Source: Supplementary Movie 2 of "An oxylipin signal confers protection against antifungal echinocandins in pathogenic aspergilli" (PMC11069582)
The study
The authors grow the pathogenic mould Aspergillus fumigatus from conidia (spores) in liquid medium, with or without echinocandin antifungals such as caspofungin, which inhibit cell wall beta-1,3-glucan synthesis, and with or without 5,8-diHODE, a signalling lipid (oxylipin) the fungus itself makes. They test what the oxylipin does to growth and to the fungus's response to the drugs.

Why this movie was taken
It is one of four matched conditions (vehicle, oxylipin alone, caspofungin alone, both). This is oxylipin alone: wild-type strain Af293 conidia in liquid YMM (glucose minimal medium plus yeast extract) with 10 µg/mL 5,8-diHODE and 1% DMSO, the drug vehicle; no antifungal is present. Single panel, phase microscopy, 10X objective, one well of a 96-well plate at 37 °C. There is no fluorescent marker; grey levels show only how the sample affects light. Images every 15 min for 21 h, from 3 h to 24 h after inoculation. No clock is printed. Scale bar 100 µm.

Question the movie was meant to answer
How do conidia exposed to 5,8-diHODE without antifungal develop up to 24 h, and what condition are the resulting cells in?

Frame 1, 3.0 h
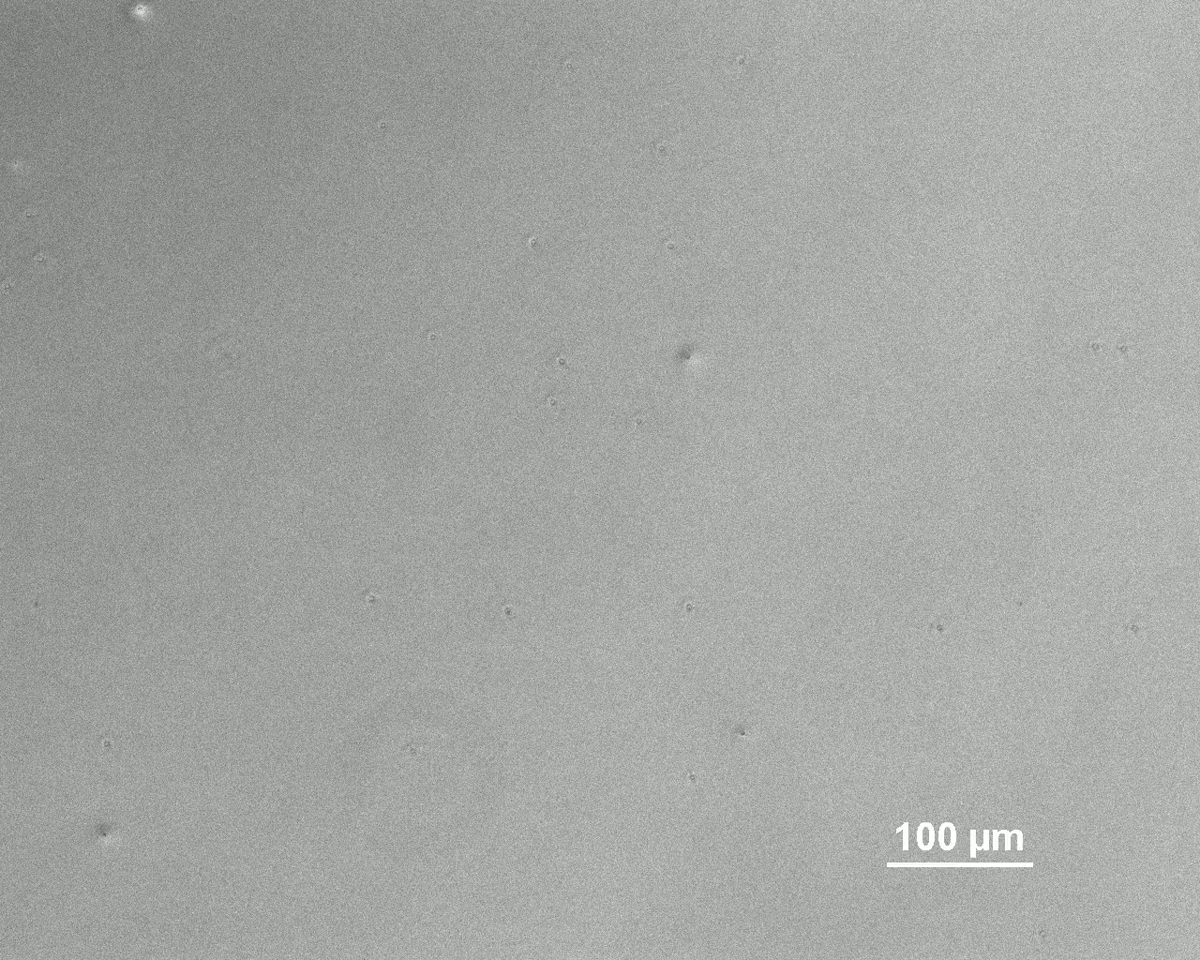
The system is a sparse population of *Aspergillus fumigatus* conidia, dormant spores sealed in a melanin and hydrophobin-rich coat, beginning life in warm, sugar-rich medium. From other work, glucose and nitrogen sources break dormancy through cAMP-PKA and Ras signalling; the spore takes up water, loosens its wall and swells evenly for several hours, then polarises. Vesicles carried along the cytoskeleton deliver membrane and wall-building enzymes, including the beta-1,3-glucan synthase that caspofungin inhibits, to one site, and turgor pushes out a germ tube that becomes a septate, branching hypha. Here glucan synthase is not drugged, so the movie asks what 5,8-diHODE alone does to germination, tip extension and branching, and whether the resulting cells stay intact. In other work this oxylipin has been linked to more lateral branching; whether that happens here remains to be seen.

At 3 h the conidia are still in the pre-polar phase: about two dozen are visible as isolated, rounded bodies only a few micrometres across, and none bears a resolvable germ tube. They are probably hydrating and starting to swell, but 10X cannot separate that from dormancy. The wide spacing leaves each spore room to found its own colony.

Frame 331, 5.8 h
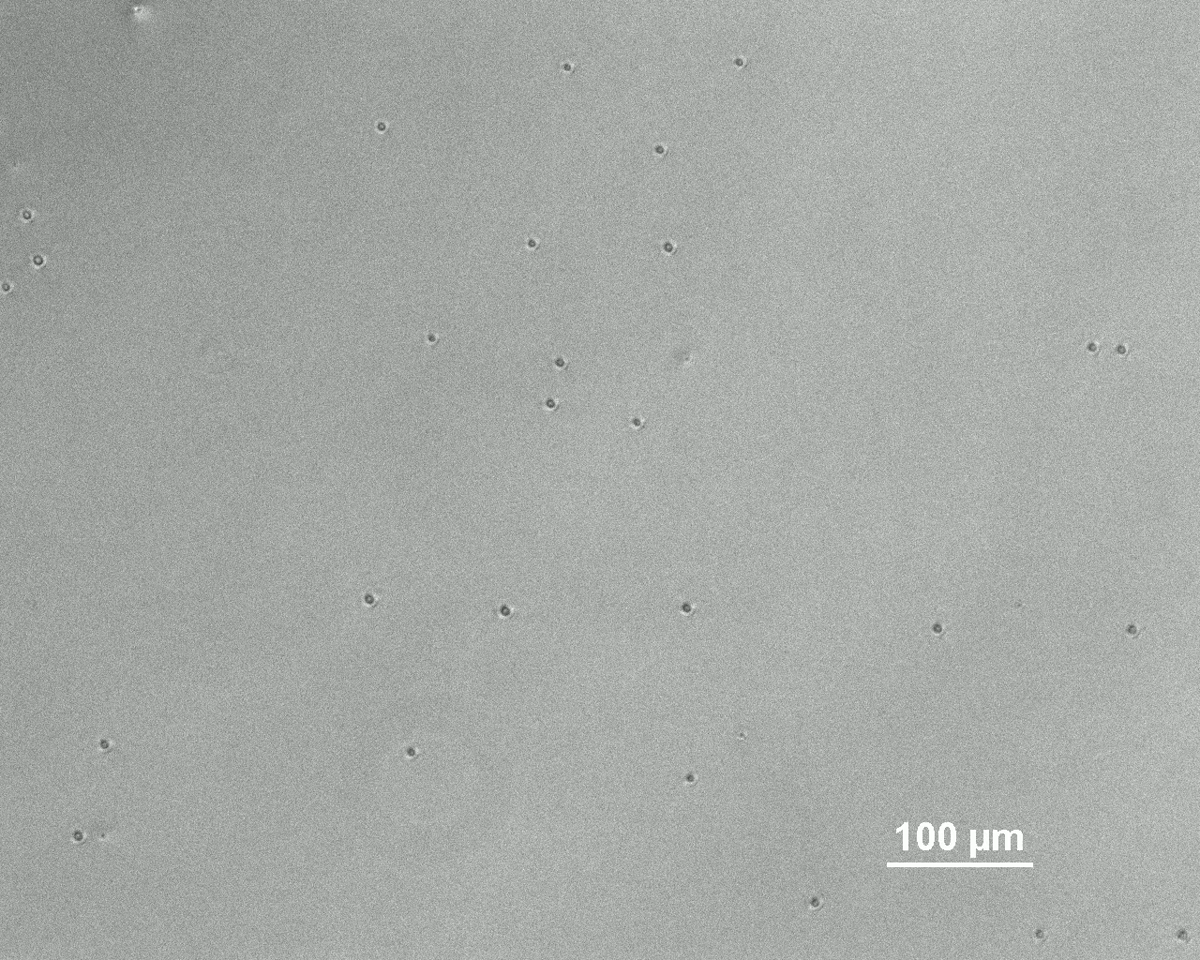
The conidia have broken dormancy and are in isotropic growth: nearly every spore becomes a larger, denser-looking, still round body by 5.8 h, and none has a resolvable germ tube. Part of the sharpening before about 4 h is the spores coming into focus, but the slower enlargement afterwards, from an apparent 5 to nearly 7 µm across, fits real swelling. In other work, this phase combines water uptake, breakdown of stored trehalose and mannitol (PMC10449517), and wall loosening that splits the rodlet-melanin coat while new glucan and chitin are laid down all around the cell.

The near-uniform response shows that 5,8-diHODE does not prevent activation, and no spore visibly bursts. Spores in the matched vehicle well reach the same apparent size about half an hour earlier; one field per condition cannot show that the oxylipin caused this small lag. Most spores keep their positions, so they are probably settled on the well bottom; a few newcomers probably sank in from the medium. Several blurred bodies fade or never swell and are probably debris.

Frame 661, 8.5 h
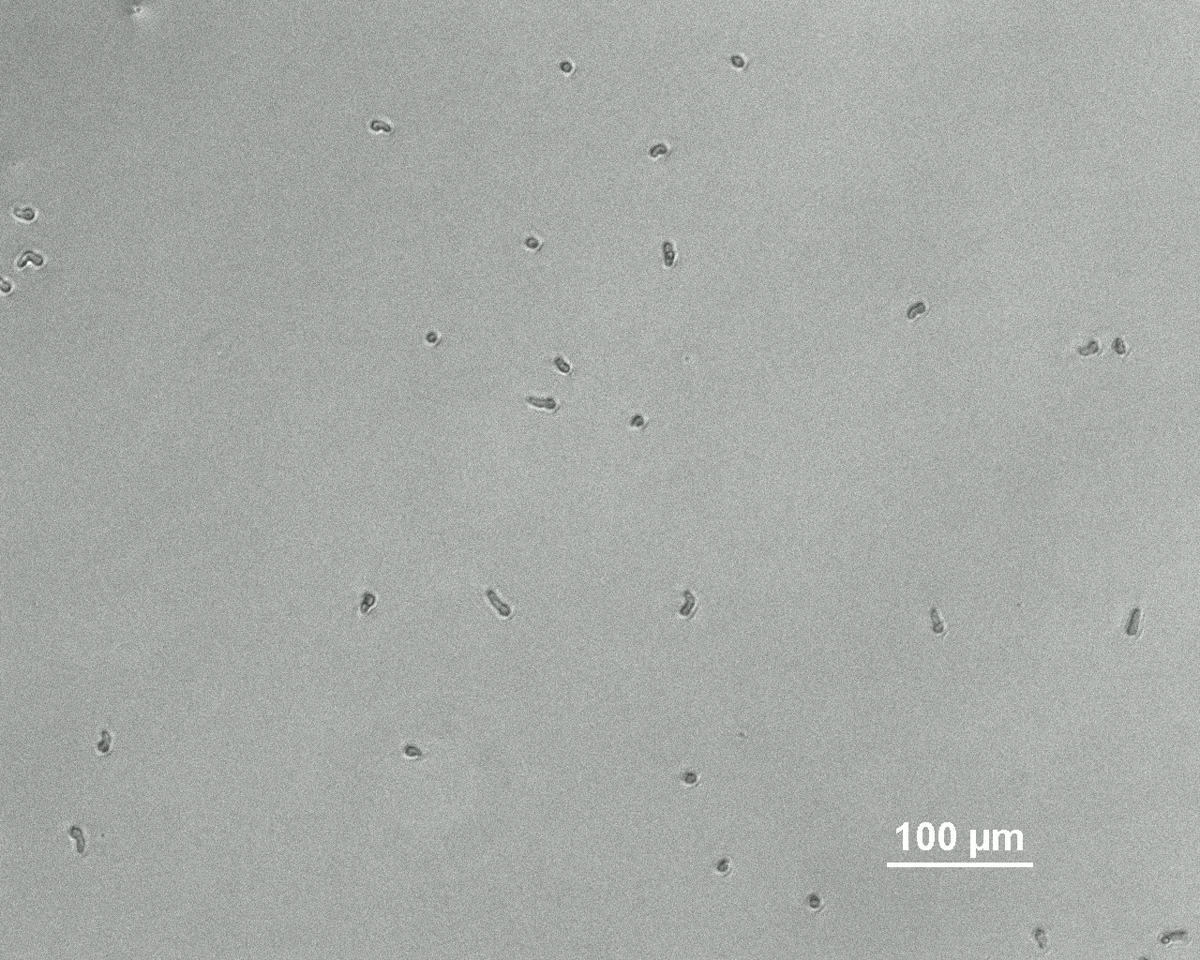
The conidia have switched from isotropic to polarised growth: most now carry a single short germ tube. The first spores become lopsided at about 7 h, and the rest follow unevenly until, by 8.5 h, roughly three quarters are elongated. The longest germlings span about 20-25 µm, so their tubes extend at roughly 10 µm per hour; several spores are still round.

In other work, Cdc42- and septin-dependent polarity sites direct exocytosis of glucan and chitin synthases to one patch of wall, which stays soft enough for turgor to push it outward while older wall stiffens. The tubes point in varied directions, suggesting each spore picks its own site. One sharply bent germling probably has a single tube whose tip changed course, since it grew from one bulge.

Thus 5,8-diHODE does not block polarity establishment. No lateral branch or burst is visible, and these tubes are too young to test the branching effect. Two spores newly in view probably settled from the medium.

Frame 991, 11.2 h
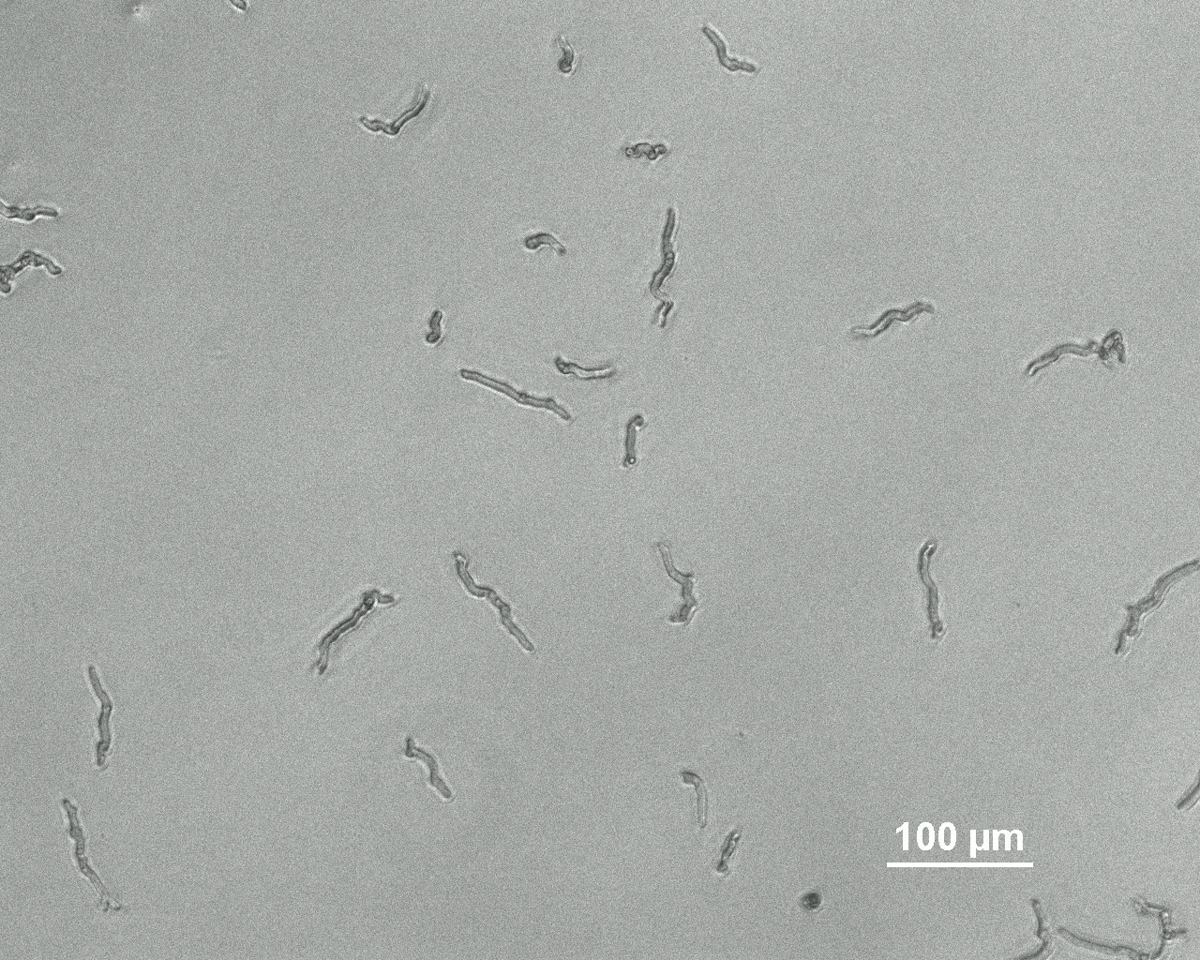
The germlings have moved into fast, sustained tip growth, and many now extend from both ends of the spore. The long central germling goes from about 22 to 80 µm, and most of that gain comes after 10 h, rising from roughly 14 µm/h to over 30 µm/h for the whole cell. Such acceleration fits a lengthening cytoplasm feeding more vesicles to its tips, and here a second tip adds to it: a new tube leaves the spore end from about 10.5 h, roughly opposite the first. In other work, this bipolar pattern comes from a new polarity site opposite the old one.

Latecomers round at 8.5 h now have short tubes, so timing still varies by hours. One of them bulges on one side by about 9 h and is two-lobed at 10 h, yet looks like a single dark ball by 11.2 h. It has probably polarised late, with its outgrowth turning up toward the viewer, though a clump of two spores would look similar.

The tubes are wavy, suggesting their growth axis wanders. A few many-armed germlings could be early branching, but second tubes or overlap could look alike. No cell visibly bursts, so walls are holding at the growing tips.

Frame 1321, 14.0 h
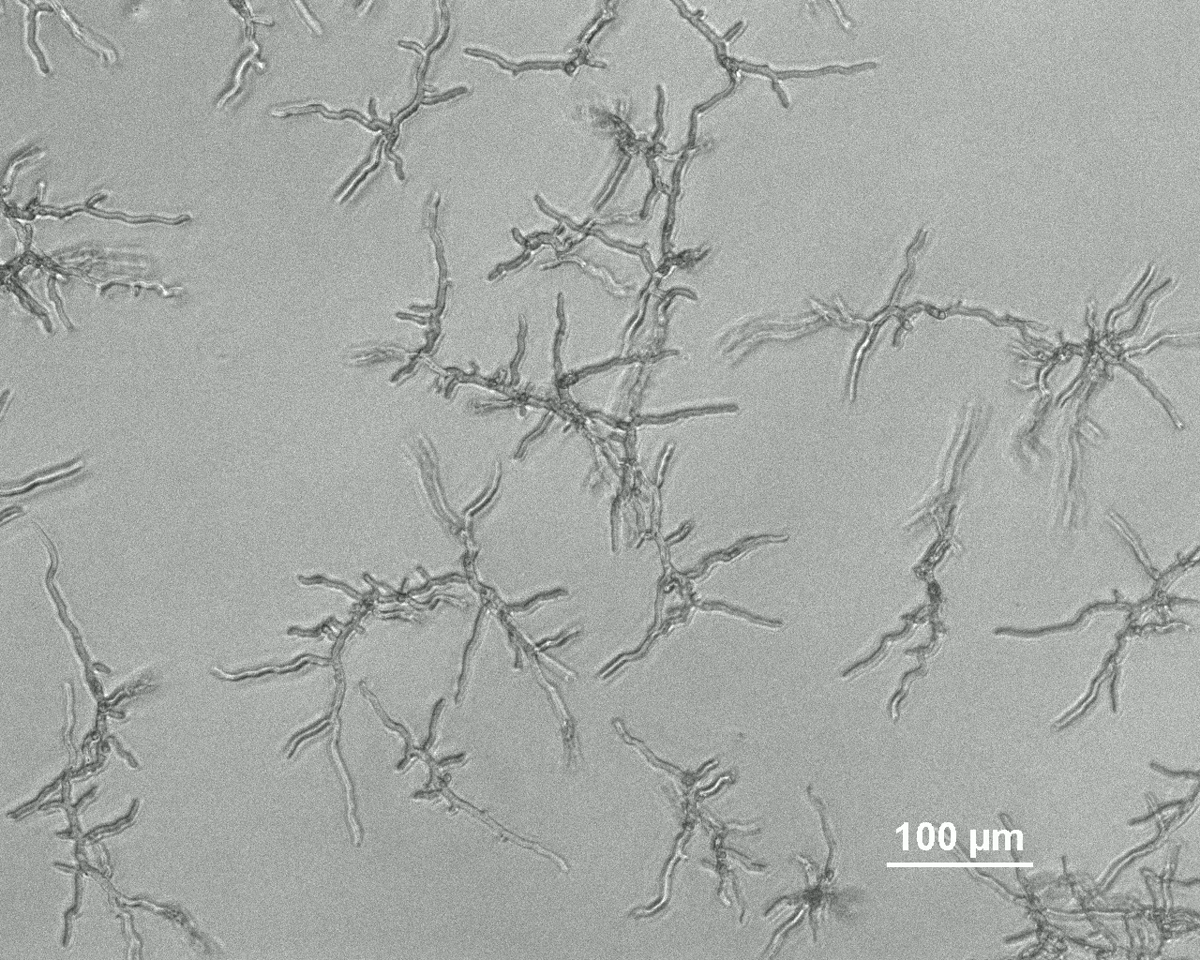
The germlings have become branching hyphae: lateral branching spreads through the population from about 11.7 h, turning single tubes into small mycelia by 14 h. The long central germling buds its first clear side shoot near 12.2 h and now carries a row of them along its older wall. Such branches need new polarity sites and local wall loosening; in other work, they often arise near septa, which 10X cannot resolve here. Individual tips advance at roughly 30-40 µm/h, so much of the colony's acceleration probably comes from multiplying tips.

In other work 5,8-diHODE raises lateral branching and stunts the tips (PMC7557911). The vehicle germlings also branch freely, and a rough tracing at equal total hyphal length finds a similar density of forks in the two fields, so dense branching here cannot be credited to the oxylipin.

The late, lobed spore sends out distinct tubes from about 11.5 h and becomes a many-armed star, unless it was a spore clump. Blurred tips probably grow up into the medium. Neighbouring hyphae cross, but fusion cannot be judged, and none visibly bursts.

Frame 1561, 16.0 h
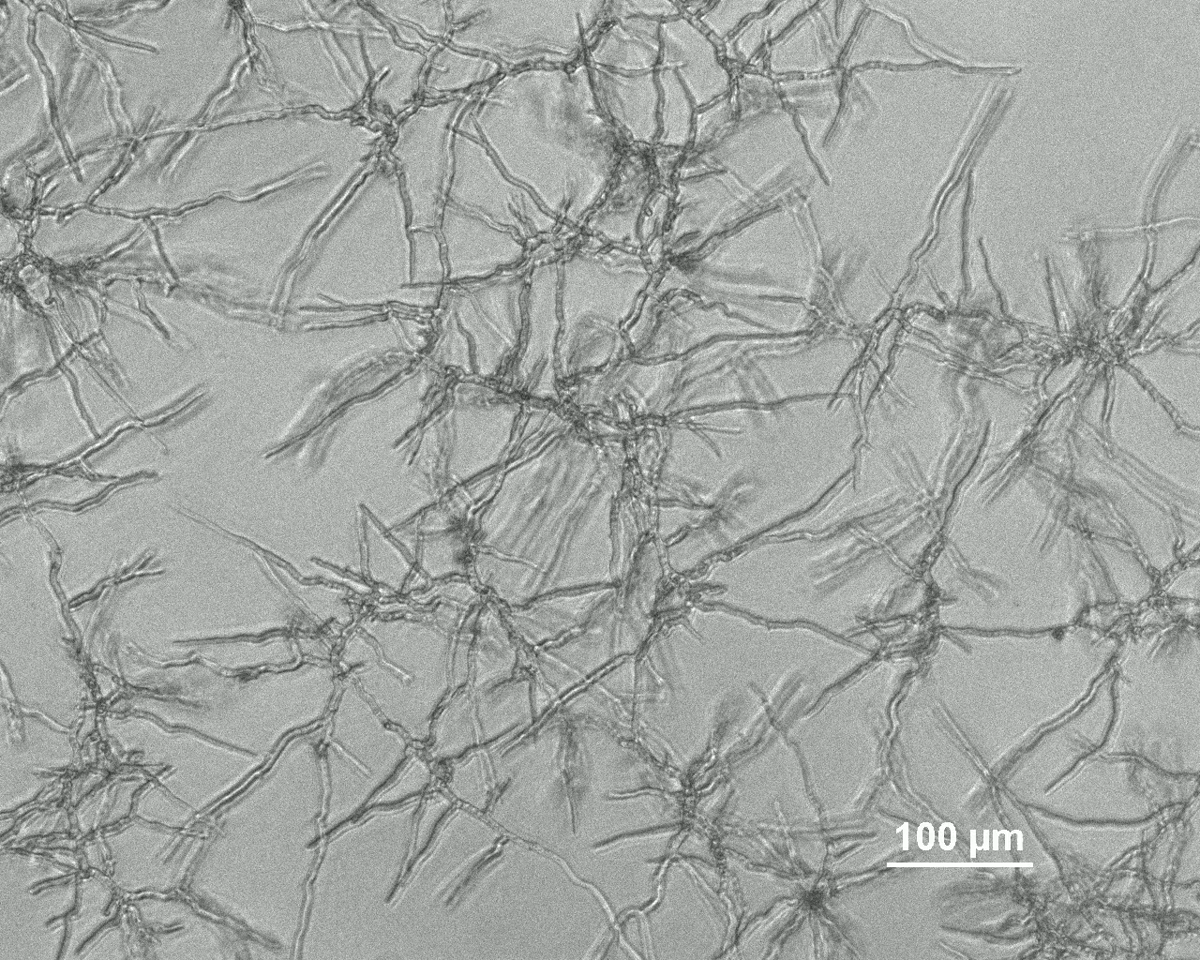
The small mycelia are merging into an open, overlapping network, as tips extend and older segments keep adding branches. From about 15.3 h the leading hyphae speed up: three followed in different parts of the field advance at about 40 µm/h before then and at about 60-70 µm/h by 16.0 h. The gain is held over several successive images rather than made in one leap, so it fits a real rise in tip growth. The lengthening hypha behind each tip probably now supplies it with more vesicles, though vesicles are not visible here.

Branching stays densest around the old germling cores, while many leading hyphae run long and straighter than the early wavy tubes. Such exploratory growth would carry tips into unexhausted medium, and fans of blurred tips show that growth also leaves the focal plane.

One hypha meets a neighbour near 15.0 h and continues beyond it, so contact does not stop growth there; fusion remains unproven. No burst is visible, so 5,8-diHODE without antifungal still permits vigorous growth with walls apparently intact.

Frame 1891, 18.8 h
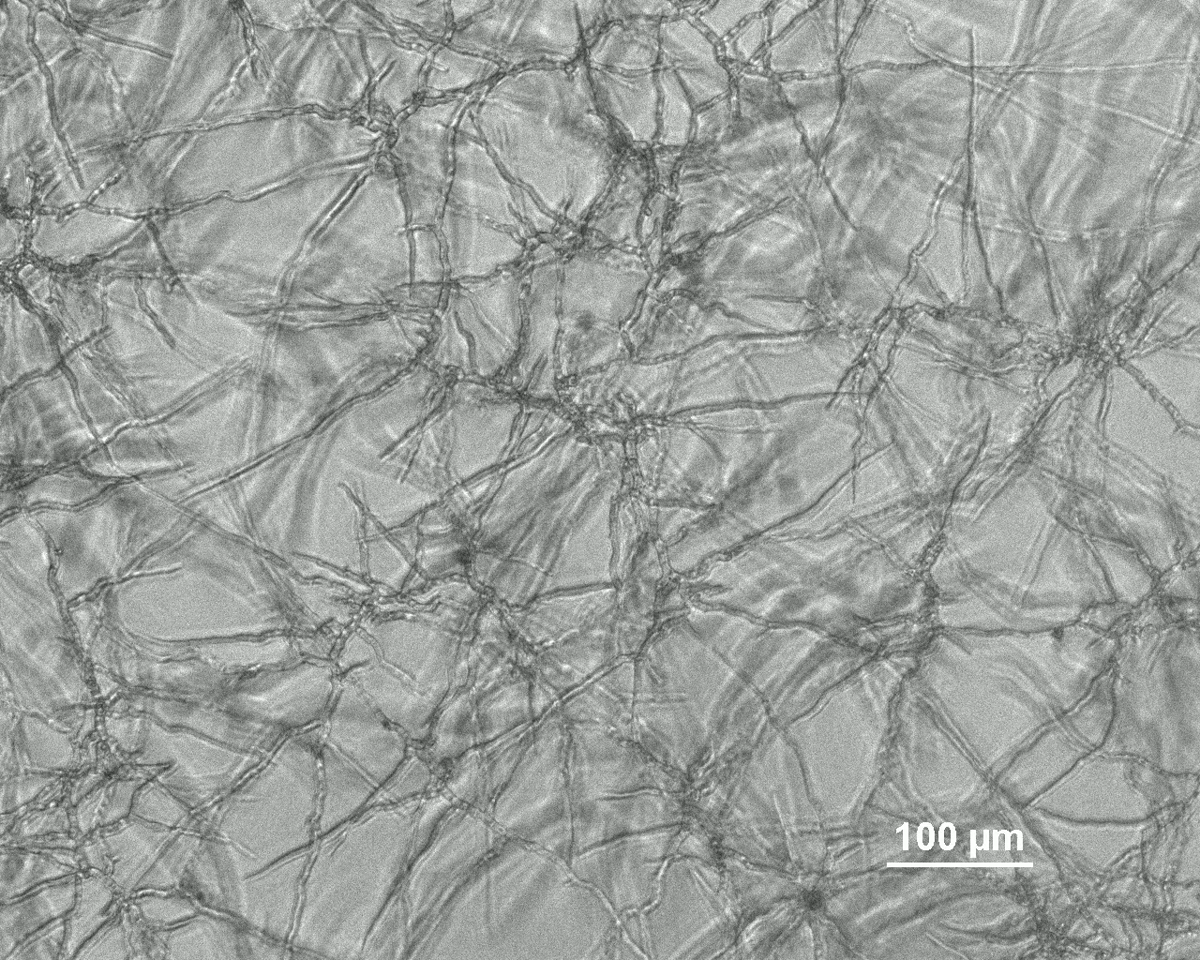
The mycelium is shifting from spreading over the well floor to filling the liquid above it. Wide, blurred hyphae sweep through gaps that were clear at 16.0 h, spreading fastest up to about 17.5 h and more slowly after that. With the floor below, they most likely rise into the medium, where oxygen and sugar should be better supplied. In other work, Af293 hyphae lie along the surface in the lowest 50 µm or so of the biofilm and stand upright above it (PMC8545126).

Tip growth on the floor is now running down, and unevenly. Short side branches near the old cores hardly lengthen. One straight leading hypha gains about 85 µm by 17.4 h, slowing as it goes, then adds only 10-15 µm and halts near 18.2 h. A second, elsewhere in the field, falls from about 60 to under 20 µm/h, while a third still advances at about 40 µm/h between 17 and 18 h. In other work, leading tips draw vesicles and cytoplasm from the hyphae behind them; here, competition for that supply, local depletion or crowding could each stall tips near the floor.

The older hyphae keep their positions and outlines, and no burst is visible, so the network appears structurally intact in 5,8-diHODE. Blur makes it hard to judge new branching or total growth.

